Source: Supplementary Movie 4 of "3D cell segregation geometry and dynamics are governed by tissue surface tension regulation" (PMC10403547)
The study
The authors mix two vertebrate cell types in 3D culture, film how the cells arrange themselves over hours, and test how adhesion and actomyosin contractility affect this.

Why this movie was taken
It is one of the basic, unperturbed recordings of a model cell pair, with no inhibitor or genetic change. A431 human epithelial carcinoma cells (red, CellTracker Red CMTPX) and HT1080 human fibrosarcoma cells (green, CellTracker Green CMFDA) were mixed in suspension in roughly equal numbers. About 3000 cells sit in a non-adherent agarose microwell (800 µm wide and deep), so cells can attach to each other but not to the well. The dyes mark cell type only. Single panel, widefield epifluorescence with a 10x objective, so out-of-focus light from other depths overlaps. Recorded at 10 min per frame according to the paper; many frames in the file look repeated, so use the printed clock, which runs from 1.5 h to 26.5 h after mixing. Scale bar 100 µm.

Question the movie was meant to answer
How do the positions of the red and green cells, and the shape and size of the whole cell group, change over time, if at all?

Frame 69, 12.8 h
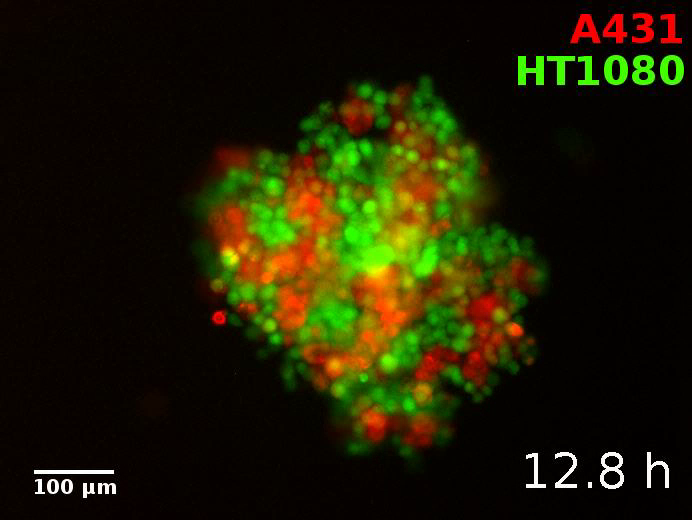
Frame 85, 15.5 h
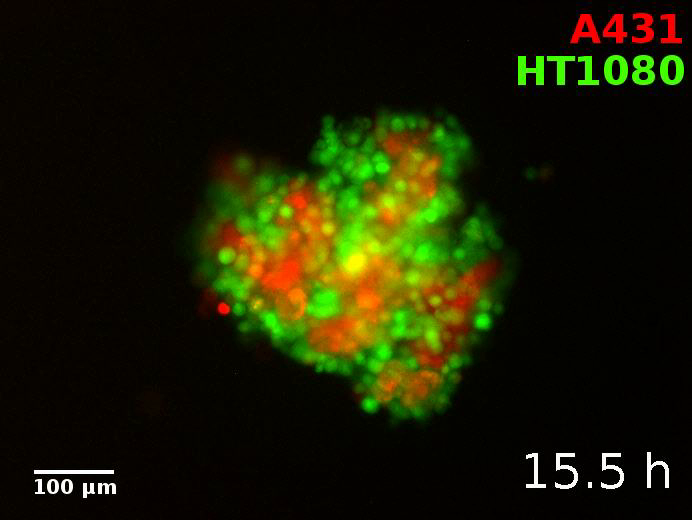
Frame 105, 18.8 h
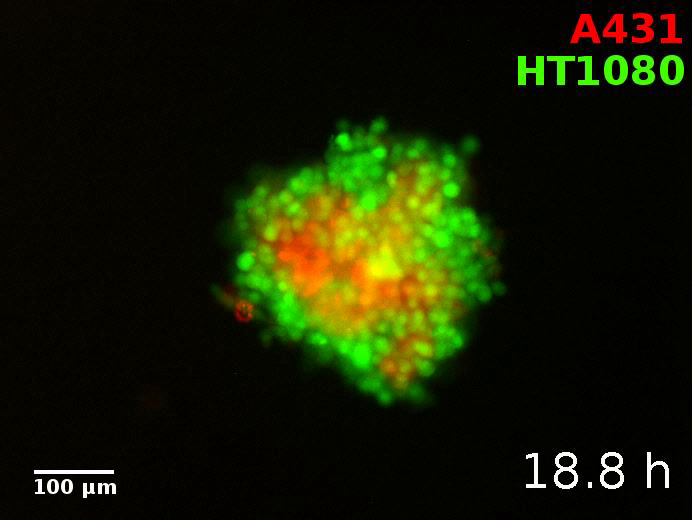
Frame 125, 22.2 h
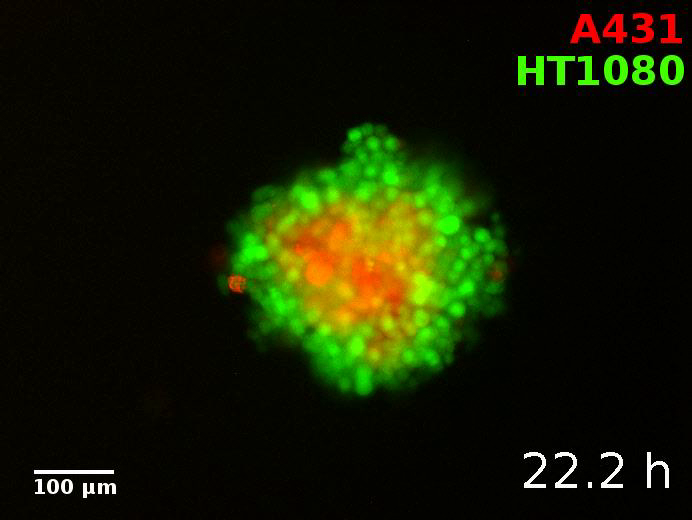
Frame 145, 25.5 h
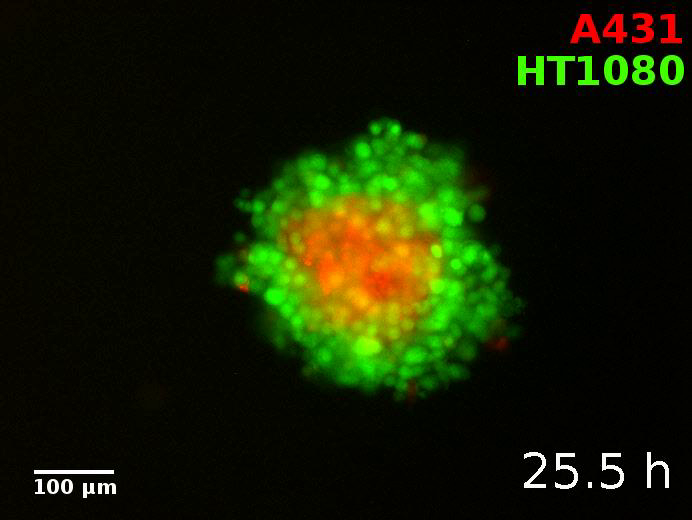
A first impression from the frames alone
Compaction and sorting run on different clocks: most shrinkage comes before rim order, and sorting continues after size stops falling. In the frames, about three quarters of the projected-area loss is over by about 13.5 h, while both cell types still reach the margin. The HT1080 border forms mainly from 15 to 19 h. The A431 domain keeps consolidating from 19 to 25 h at nearly constant size. One tension-driven process would be expected to do both together. Inference: contraction may be set by early adhesion and actomyosin, and sorting by slower neighbour exchange or delayed maturation of A431 junctions.

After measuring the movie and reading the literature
Cell group shrinks hours before cell types separate
In a mixed group of two human tumour cell types, most of the visible shrinking comes about four to seven hours before the types separate into core and shell; the order recurs in two other mixtures but is reversed in a fast-sorting fish mixture, so it is not a general rule.

Not tested here: cause. No movie adds an inhibitor or adhesion block after compaction, and none shows junctions, tension, tracks or volume.

Mixed cells in a non-adherent well begin as a loose disc, gather into a ball, and end with one type inside the other. The first reader proposed that gathering and separating follow different clocks. The timing is real in this movie; independent clocks are not established.

In Movie 4 the projected area falls by about 64%, and 73-78% of that loss is over by 13.5 h, when both types still share the margin. Area is half done at 11.3 h, rim clearance at 15.0 h, and depth order and domain size at about 18 h. After 19 h area changes by 2% while the core consolidates. Threshold and rim width do not remove the lag. Two cautions: on a log scale domains grow from about 8 h, during shrinkage, and 1 of 12 rim sectors changed before the area half-time. The area loss may mainly be a disc rounding up.

The lag recurs in Movie 10, with colours reversed (area 24.2 h, rim 27.0 h, depth order 33.3 h), and in Movie 5 (5.7, 11.3 and 11.7 h). Movie 7 control agrees but may show the same aggregate; under ROCK inhibition neither shrinkage nor domain growth goes far. Movie 3 contradicts a general rule: rim and depth order are half done with 24-29% of area loss done, though it starts already clustered. Movie 11 is mixed. In Movie 10 depth order and coarsening begin slightly before the main contraction.

I prefer one contractile, tension-driven system with unequal relaxation times: the whole group rounds first, and A431 is buried more slowly by domain fusion and rearrangement. The premise that one tension must do both together does not follow; sorting theory already treats rounding as exponential and sorting as a slow power law. Both steps being late in Movie 10 suggests linkage, but it compares single movies, and A431-ctrl cells alone compact early (Fig. 4a). Delayed junction maturation remains open.

The paper plots sorting in mixtures, with its lag (Figs 3c, 5a), and compaction in pure aggregates (Fig. 4a). Supplementary Figs 1 and 4 show endpoints only. It does not compare the two in one aggregate. The nearest opened paper is PMC8389523; the Hydra experiment it cites was not available. What remains is a modest new case of a known kind, in three mixtures with one exception.

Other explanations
(1) Separate controls: early contraction, sorting delayed by A431 junction maturation (about 20%). For: sorting continues at constant size (Movies 4, 5); the order differs in Movie 3. Against: both are late in Movie 10 and both stall in Y27632, but each is one movie and cannot exclude it. Test needed: junction marker, or inhibitor after compaction; cannot be run here.
(2) Measurement and projection (about 15%): area loss may mostly be disc rounding and not volume loss (inference: final area as a sphere is about 1.8e7 µm3, which fits a roughly 77 µm thick disc at 1.5 h); linear scaling makes domain growth look late; widefield overlap hides buried cells. Against: log domain growth still reaches half 5 h after area; 3D cluster sizes in Fig. 3c (n=6) stay flat to about 10 h and climb to 26 h; rim clearance is directly visible. Volume could not be measured from tilted renderings.
(3) Dye, bleaching, display (under 5%): lag persists with colours swapped and ratios are normalised per frame.
(4) Active spreading or proliferation of HT1080 (about 5%): untested, no tracks.

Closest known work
Nearest opened: PMC8389523 (passages), a simulation of sorting kinetics: cluster rounding is generally exponential and sorting a slower power law limited by cluster diffusion. Same idea of unequal relaxation times; differs in being about clusters in simulations, not shrinkage of a whole mixed aggregate. PMC10403547 (opened, source): both halves plotted separately. PMC9747056 (passages): core/shell spheroid model, no such timing in passages read. Abstract only: PMC3563668 (contractility tunes tissue viscosity and surface tension), PMC6364585 (tension and adhesion in sorting), PMC6023212 (aggregation monitoring in microwells). Probably nearest experiment: Cochet-Escartin et al. 2017, Hydra sorting starting from a flat sheet (described); not available in the open collection. Six searches found no direct match. What is left as new: measured order and delay of area loss, rim clearance and core formation in the same aggregates, with one exception.

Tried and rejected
My first draft called Movie 3 untestable and claimed linked clocks from Movie 10; a re-check of crossing times made Movie 3 a counterexample and weakened the link. A check gave no output and was rerun as checks. Movie 5 rim ratio and index first moved the wrong way (rim 0.82 to 1.01 by 5.7 h), so their percentages are rough. In Movie 10 the rim ratio passed 25% at 9.7 h transiently, and stably only at 24.6 h. Movie 11 depth index has no usable trend. Movie 7 area and correlation length are approximate (tilted rendering). Threshold, rim width and display scaling do not remove the lag. A check opened a wrong id for the Hydra paper.

